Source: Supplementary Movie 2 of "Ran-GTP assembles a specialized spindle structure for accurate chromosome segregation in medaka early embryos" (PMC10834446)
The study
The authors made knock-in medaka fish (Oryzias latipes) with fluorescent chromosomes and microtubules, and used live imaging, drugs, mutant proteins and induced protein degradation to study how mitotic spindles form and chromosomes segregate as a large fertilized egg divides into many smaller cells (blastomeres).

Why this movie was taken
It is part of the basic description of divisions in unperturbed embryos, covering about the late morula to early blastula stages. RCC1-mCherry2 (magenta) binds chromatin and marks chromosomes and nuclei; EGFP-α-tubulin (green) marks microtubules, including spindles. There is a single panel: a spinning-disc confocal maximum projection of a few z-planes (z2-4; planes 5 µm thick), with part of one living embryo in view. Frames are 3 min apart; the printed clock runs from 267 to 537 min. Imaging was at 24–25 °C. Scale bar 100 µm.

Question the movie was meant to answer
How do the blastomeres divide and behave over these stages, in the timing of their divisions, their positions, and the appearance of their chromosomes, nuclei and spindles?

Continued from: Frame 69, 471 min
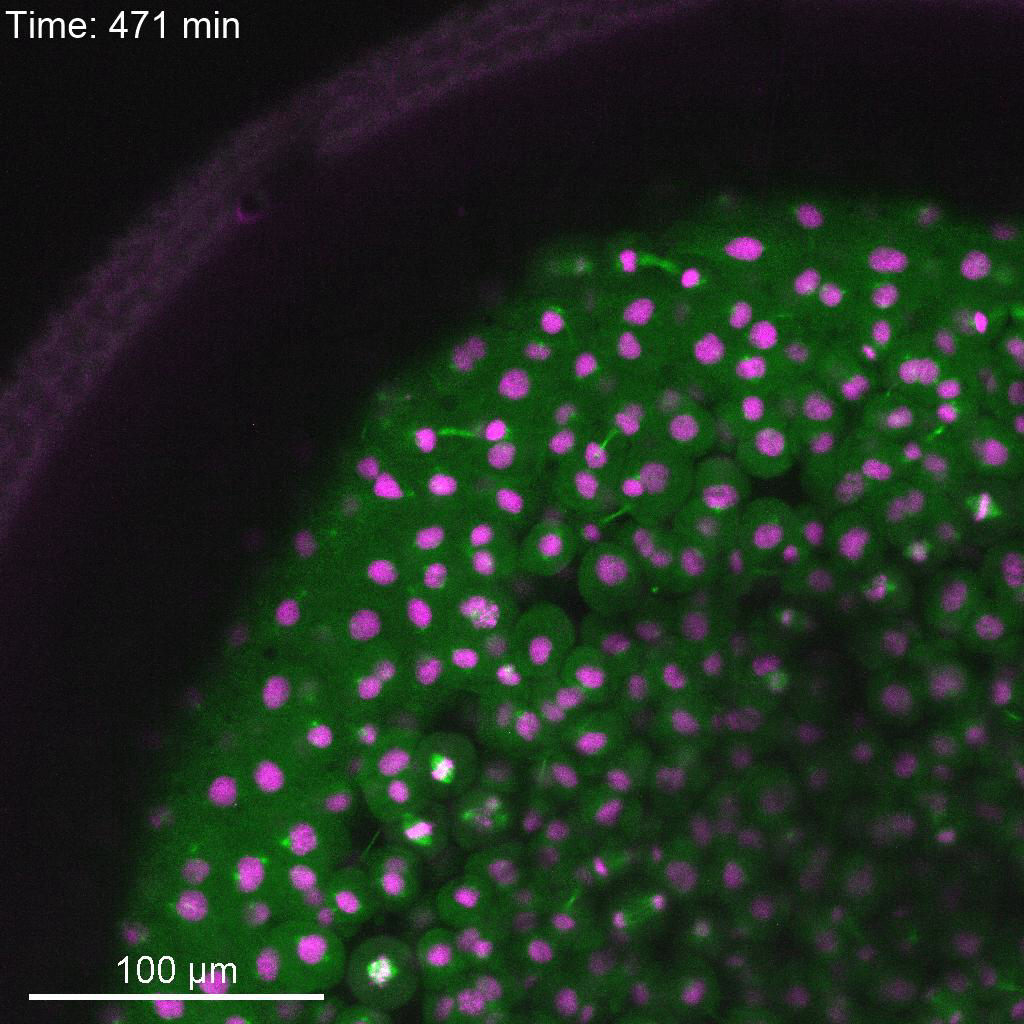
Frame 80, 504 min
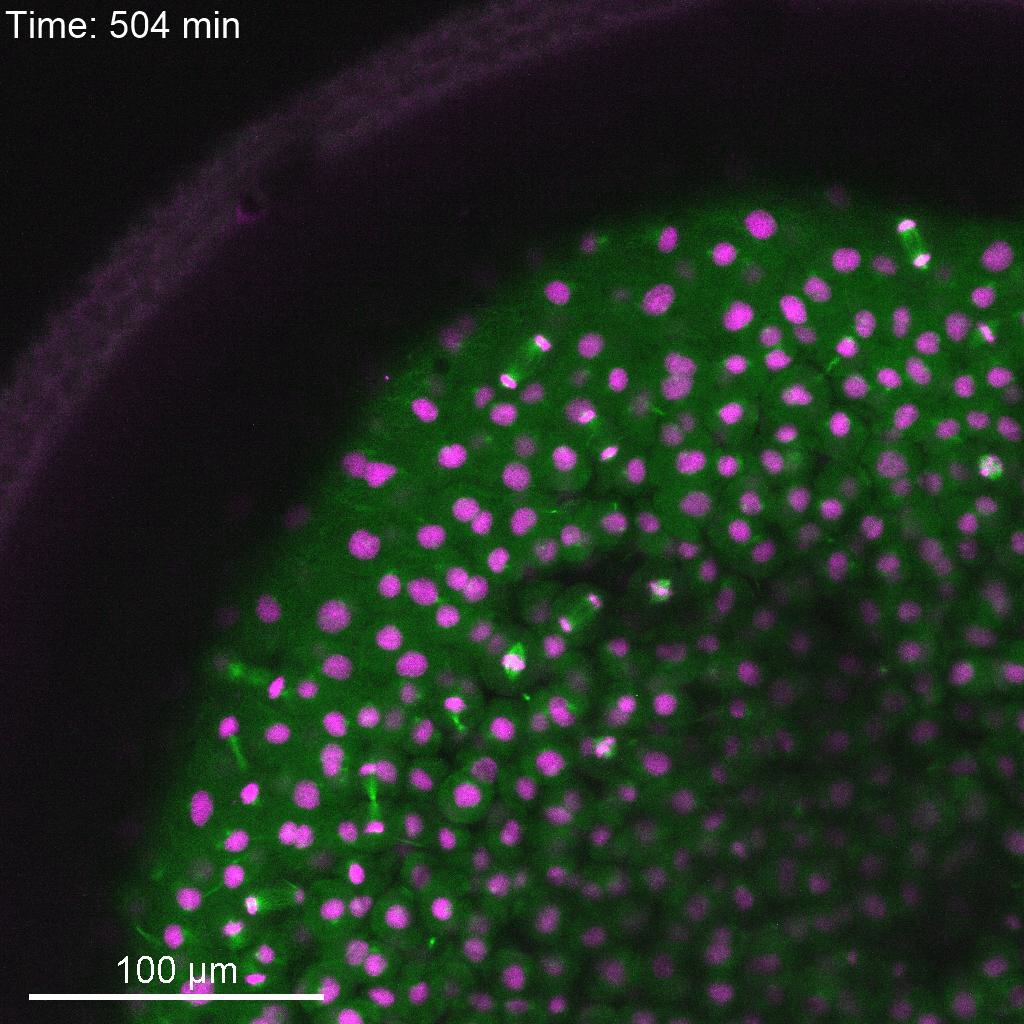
The blastomeres keep dividing in small staggered clusters, and once committed they still move quickly. The group beside the lower-left gap finished first: the cell with scattered chromosomes at 471 min was in anaphase by 477 and its sisters were joined by a bridge by 483. Two adjacent edge cells, with asters beside their nuclei at 471, had spindles by 477 and entered anaphase together by 483, so near-synchrony can survive between neighbours. Three more cells nearby condensed chromatin around 489-492 min, and all are now in telophase. Two upper edge cells, with spindles at 498, are in anaphase.

The lower-left gap widened until about 483 min and has since closed, so such gaps are transient. Mitotic rounding probably helps open them, with cells spreading and adhering again afterwards, although movement out of the imaged planes could contribute.

The multipolar division's small pair still lies side by side in interphase, 75 min after its anaphase. Long interphases are common at the rim, so this alone does not show a response to missegregation.

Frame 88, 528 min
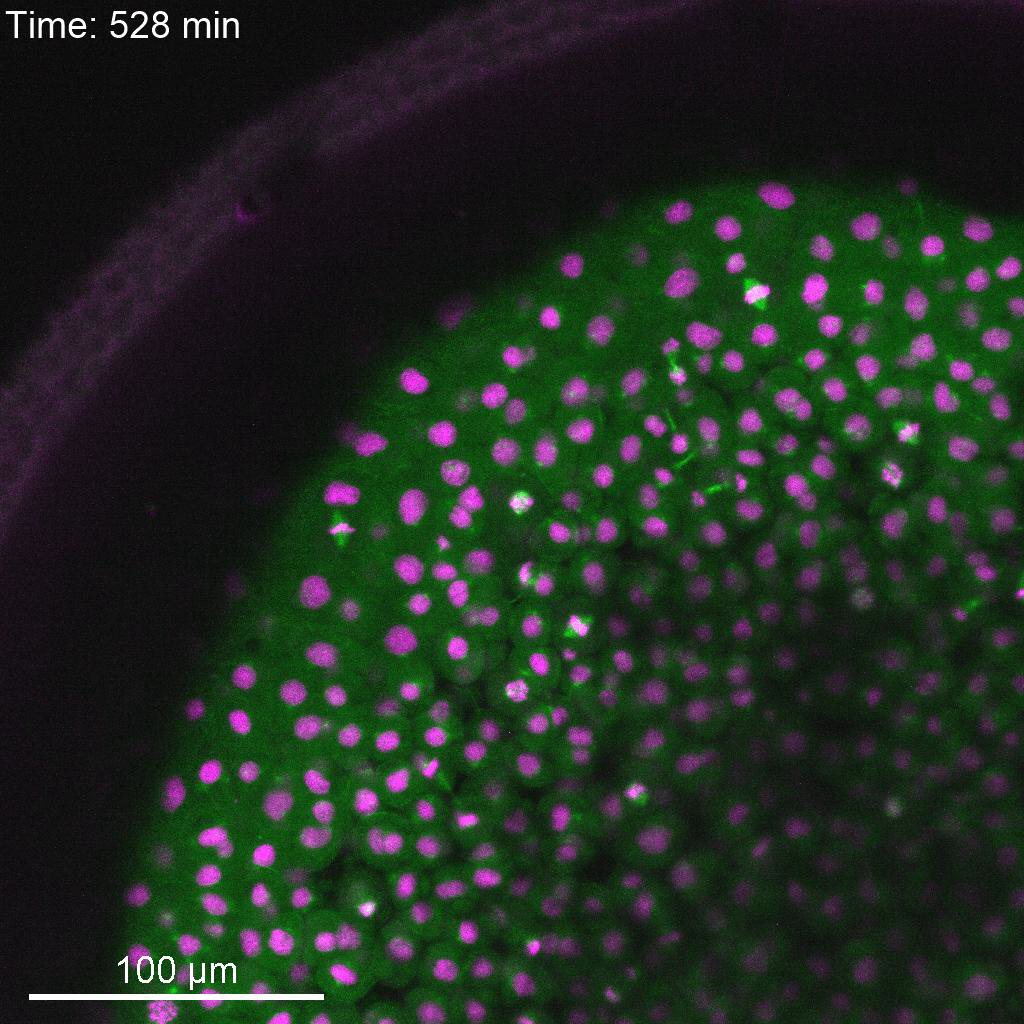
The blastomeres now divide as scattered individuals and small clusters against a largely interphase background, so the early shared rhythm is essentially gone. Local coordination survives: several neighbours just inside the upper edge were in early mitosis at 519 min, were parting or had parted their chromatids by 525, and some are now in telophase, joined by bridges. An inner cell near the left edge went from prometaphase at 513 min to separating sisters by 519, so mitosis remains quick. Only one far-left edge cell has a clear spindle, with its plate now tight.

That spindle and one near the upper edge span only about 11-13 µm, consistent with further scaling as cells shrink, although tilt matters. The upper-edge sisters that were in anaphase at 504 min stayed joined by a thin tubulin bridge until about 519, but it is no longer visible. Bridge microtubules therefore outlast nuclear rebuilding and then disassemble; whether abscission is complete cannot be seen without a membrane marker.

An inner gap widened by 519 min and largely closed by 525, supporting transient adhesion changes. The multipolar division's small nuclei still touch near the edge in interphase, nearly 100 min after their anaphase, the outer one fading as it leaves the imaged planes.

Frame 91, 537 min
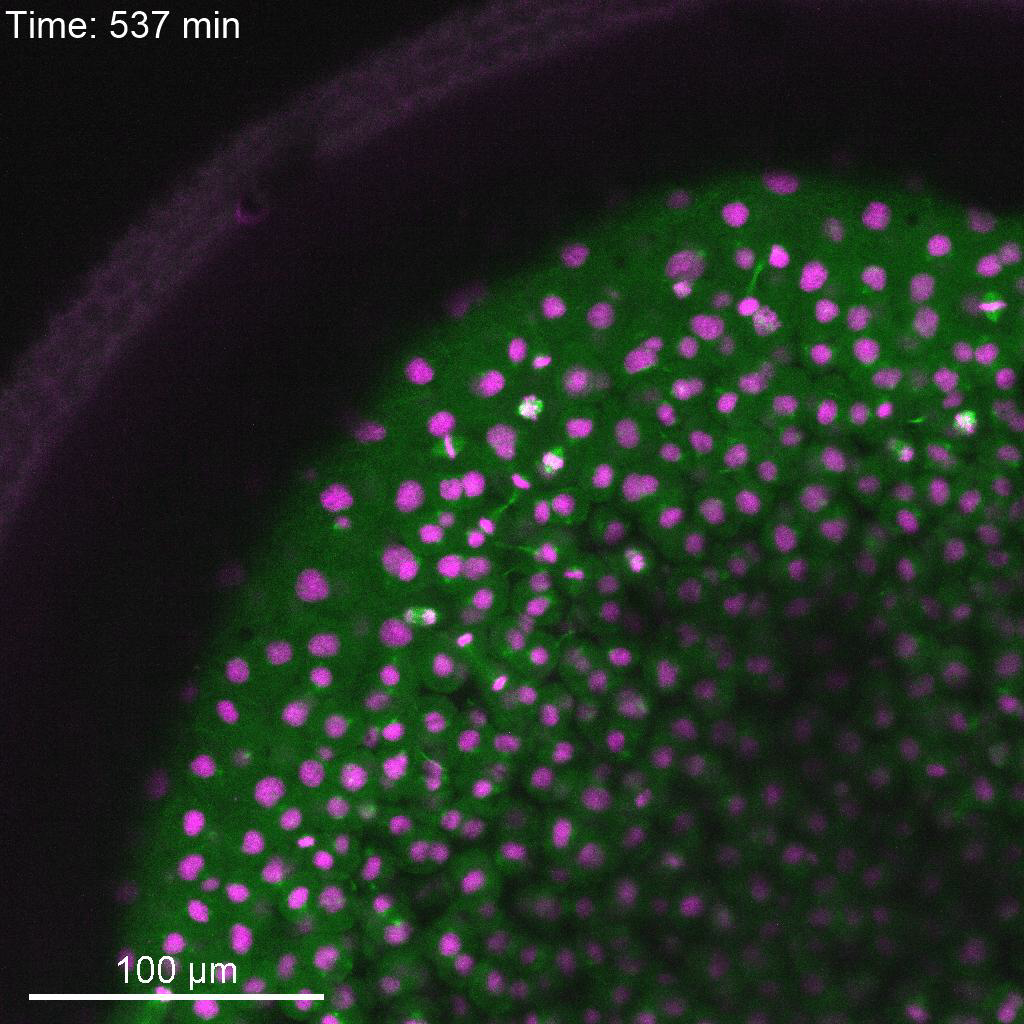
The blastomeres are finishing one scattered set of mitoses as other cells start theirs, so the movie ends with a desynchronised blastoderm whose mitosis is still fast. The far-left edge cell that held a tight plate at 528 min had separated its sisters by 531. The upper edge cell with a plate at 528 now has well-parted sisters joined by a thin midzone bridge. An inner cell with scattered chromosomes at 528 had a compact spindle by 531-534 and is now in anaphase, the same roughly 9 min course seen at 267 min in far larger cells. Shorter spindles have therefore not visibly slowed or speeded mitosis.

New spindles sit inside the left edge, one with a tight plate and another probably just separating its chromatids, while large edge nuclei beside them stay in interphase. This fits independent cell timers with varied interphases, probably set by replication or CDK1 activation. Zygotic transcription could contribute, but neither marker reports it.

Of the multipolar division's small pair, the inner nucleus is still in interphase, 108 min after its anaphase, while the outer one has faded from the imaged planes. The missegregated cell has therefore neither divided again nor visibly fragmented its visible nucleus.

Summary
Medaka blastomeres cleave the blastoderm's cytoplasm without growth, alternating chromosome segregation with nuclear rebuilding. At 267 min most visible cells were in mitosis, offset by minutes; at 282–285 min none had a spindle. Successive rounds spread that offset, with many inner cells preceding edge neighbours, though never strictly. Left-edge cells last divided together near 312–315 min after a cycle of about 36 min. Those followed individually then took 69 to 117 min to reach anaphase again, and two sisters divided 27 min apart. Mitosis from prophase to anaphase stayed at about 9–12 min, so the added time lay mainly in interphase, probably in replication or CDK1 activation. By 528–537 min divisions were scattered singly or in small clusters. Nuclei became more numerous and shrank from about 10 to 7 µm, and spindles shortened from roughly 35 to 11–13 µm.

One edge cell, possibly formed by fusion of two non-sister cells, held two spindles at 312 min, left a binucleate daughter by 330, which built a multipolar spindle at 426 and segregated three chromatin masses by 441. Two of them stayed side by side as interphase nuclei; one was still visible at 537 min.

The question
The movie answers this largely. It shows loss of synchrony (267–285 versus 372–537 min), interphase lengthening at the edge (312–432), brief mitosis throughout and smaller spindles and nuclei (267, 408, 537). Most followed divisions were bipolar, with chromosomes condensing, aligning and segregating before round nuclei re-formed. Position matters: inner cells often divided before edge cells, and neighbours often divided together (345, 408, 504). Deep cells shifted among their neighbours more than rim cells did, rounding and opening and closing gaps, while rim cells lost distinct outlines. Earlier medaka cleavages are already staggered, centre before rim, and transcription starts near the 64-cell stage but later in peripheral cells (PMC3131289), so this movie continues a drift already under way. Cell boundaries and chromosome numbers are not resolved, few lineages can be followed, only a few planes of one embryo are seen, and transcription is unreported.

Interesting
1. The two spindles at 312 min came from nuclei of different mothers, which argues for cell fusion rather than incomplete cleavage, though overlap in projection is not excluded. The later multipolar cell entered anaphase about as fast as its neighbours. Its spindle checkpoint may be weak, as in zebrafish cleavage (PMC7290841), or its attachments may have satisfied it. I am confident of the lineage and timing, not of the causes. Membrane and kinetochore markers, plus nocodazole with and without Mps1 inhibition, would test both.

2. Outer blastomeres kept slightly larger nuclei and blurred boundaries while inner cells were rounded and more mobile (390, 537 min). The outer cells may be becoming an enveloping epithelium. A lower nucleus-to-cytoplasm ratio could be expected to delay their cycle lengthening, yet they lengthened clearly. The difference is fairly certain, its meaning speculative. Membrane imaging, epithelial markers and cell-volume measurements with cycle tracking would test this.

3. Tubulin bridges outlasted nuclear rebuilding, one edge cell's for about 24 min (405–429) and the multipolar cell's until about 465. Yet sisters joined by a bridge after 315 min divided 27 min apart, so such bridges probably do not keep cycles in step, or they seal early. Persistence is certain; sealing is a guess. Photoactivating a diffusible protein in one sister, with an abscission marker, would test it.

